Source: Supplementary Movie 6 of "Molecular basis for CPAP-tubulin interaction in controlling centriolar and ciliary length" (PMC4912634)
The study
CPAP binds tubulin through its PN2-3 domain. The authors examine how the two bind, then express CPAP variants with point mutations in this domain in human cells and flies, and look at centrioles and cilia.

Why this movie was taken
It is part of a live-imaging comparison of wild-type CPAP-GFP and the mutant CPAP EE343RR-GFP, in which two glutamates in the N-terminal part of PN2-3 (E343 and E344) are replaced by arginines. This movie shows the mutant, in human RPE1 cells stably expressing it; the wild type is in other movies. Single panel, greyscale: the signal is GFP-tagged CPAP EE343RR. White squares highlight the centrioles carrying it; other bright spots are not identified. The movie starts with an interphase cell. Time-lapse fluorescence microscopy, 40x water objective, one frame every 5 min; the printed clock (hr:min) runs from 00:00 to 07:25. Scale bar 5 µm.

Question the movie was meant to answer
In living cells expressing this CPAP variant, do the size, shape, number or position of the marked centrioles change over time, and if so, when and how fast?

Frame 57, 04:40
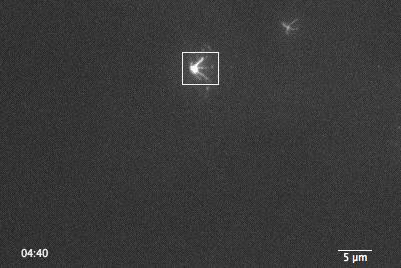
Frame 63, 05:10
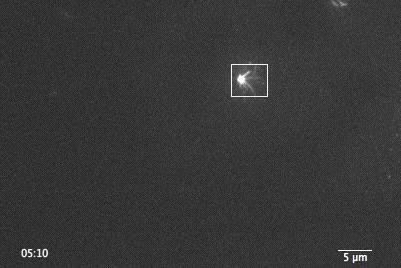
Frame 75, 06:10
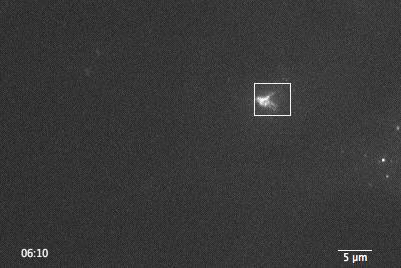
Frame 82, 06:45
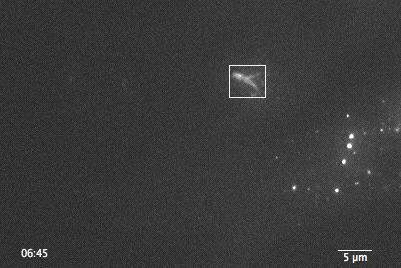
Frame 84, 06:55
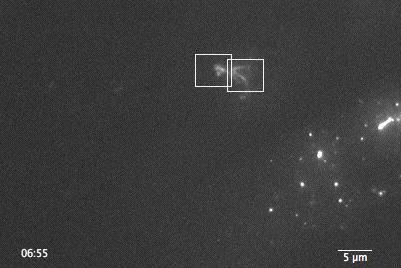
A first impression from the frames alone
Long CPAP-bearing arms bend into curves. Seen: the second centrosome first looks loop-like at 04:25, then has one bowed arm around 04:50. The marked centrosome's lower arm curves from 05:50 and at 06:45, and a hook appears at the edge late on. Established: complete nine-triplet centrioles are stiff. Inference: at least the outer part of these arms is probably made of few microtubules, so the mutant may produce incomplete extensions as well as, or instead of, longer walls.

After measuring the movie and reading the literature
Overgrown centrioles look bowed, as already pictured
In one recording of cells carrying a growth-promoting CPAP mutant, two of three centrosomes measured had a long arm that is curved rather than straight; the paper already pictures this, and light microscopy cannot say whether such arms have an incomplete microtubule wall.

The first reader saw curved arms on centrosomes of CPAP EE343RR cells and inferred that they hold few microtubules. The curve is real in two of three centrosomes measured, all in one recording; the inference cannot be tested here, and the paper's nearest electron micrographs do not support it.

The clear case is the unmarked centrosome at the top of the field. In frames 58-60 one arm of 2.7-2.9 µm bows by 0.42-0.56 µm, beyond the 99% limit of 0.35 µm for synthetic straight rods. A second test with trimmed, jittered traces detects the arm in 4 of 4 frames and finds 150 of 150 synthetic arcs. The apparent loop at 04:25 is two bowed arms that soon open. The late hook is a U cut by the field edge. The marked centrosome, which the reader also cited, does not hold up: 3 of 8 frames pass, marginally, beside overlapping bright arms, and the frames for 05:50 and 06:45 fail.

Movie 7 is another crop of the same recording, 20 frames later. Its boxed right-hand centrosome is the unmarked one here, so it is no independent repeat. It does extend the view: the arm is bowed in 7 of 7 frames sampled over 1 h 45 min, and an isolated arm in the sister cell is bowed in 7 of 8. Under the stricter first test these fall to 5 of 7 and 5 of 8. Rotation and flexing cannot be told apart. Wild-type centrosomes are too short to compare.

The cause is untested. The reader assumed that complete walls are too stiff to bend. A wild-type cilium in the paper bends over about a micrometre, so curvature alone does not prove a sparse wall, though a cilium has doublets rather than triplets. Mutant mother centriole and cilium look complete in cross-section, and mutant daughters are straight-walled but short; none is shown to be a long curved arm. CPAP-GFP coating other microtubules is also possible. Incomplete distal walls remain plausible because they are described for excess CPAP (PMC10681902), and irregular long centrioles for GFP-CPAP (PMC11756378).

The source paper prints these curved arms in Supplementary Figure 12b, and its legend calls them elongated centrioles without mentioning curvature. What is left as new is only a measurement. Tomography or expansion microscopy along a curved arm would be needed to decide what it contains.

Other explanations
1. Complete nine-fold wall that is long and flexed or grew curved, about 30%. For: Supp Fig 9b mutant mother and cilium complete; a wild-type cilium bends over about 1 µm in EM (Supp Fig 8a i), so curvature alone does not require few microtubules. Against: a cilium lacks C-tubules; mutant daughters in EM are short and straight.
2. CPAP-GFP coating a cytoplasmic microtubule bundle or a cilium, about 20%. For: CPAP-GFP is the only marker; another cell in Movie 6 has faint fibres in frames 11-18 (supplied frames). Against: arms are bright, joined at the centrosome and last for hours; fixed mutant arms carry CP110 at one end and are separate from the cilium label (Fig 3a, 3d).
3. Two straight bodies overlapping in projection: about 5% for the second centrosome and sister; the leading reading for the marked centrosome. For: two-segment kinks fit as well as or better than circles in a few frames (sister 52 and 58, second centrosome's other arm 60, marked 82, 85, 87). Against: circles fit the second centrosome's upper arm better in every frame traced; the sister's arm is isolated.
4. Noise or tracing error: rejected for the second centrosome and sister, not for the marked one.
5. Motion blur or stack projection: exposure and stack settings not found; drift per 5 min is only several px, so unlikely but untested.

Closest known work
PMC4912634 (source, opened) is nearest: same cells and, by shape, the same centrosome, curved in Supp Fig 12b; curvature not commented on.
PMC10681902 (opened, passages): says CPAP overexpression gives long centrioles that are fragmented, incomplete and asymmetric at the distal end; tomography of plasma cells shows such classes. Differs: not this mutant, not live, curvature not mentioned in passages read.
PMC11756378 (opened, passages): wild-type GFP-CPAP gives 'overly long, irregularly shaped centrioles' beyond 1 µm in about 10% of U2OS cells. Differs: no link from shape to wall.
PMC5871873 (opened in part): long centrin threads are acetylated-tubulin positive, ARL13B negative; an 1800 nm centriole in EM, with a crack. Differs: cancer lines.
PMC2993638 and PMC7265320 could not be opened: leads only.
Left as new: only a measurement of the curvature.

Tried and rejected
Movie 7 as an independent repeat: rejected. Closed ring at 04:25 and single hooked arm late: rejected. Marked centrosome as evidence of curving: not kept, 3 of 8 frames and marginal. Wild-type movies as curvature control: objects too short. Microtubule number from arm brightness: not attempted, since GFP marks CPAP and display scaling is unknown. Flexing versus rotation: not separable in one view. End points and frames were hand-picked; a check tests the end points, not the frame choice.

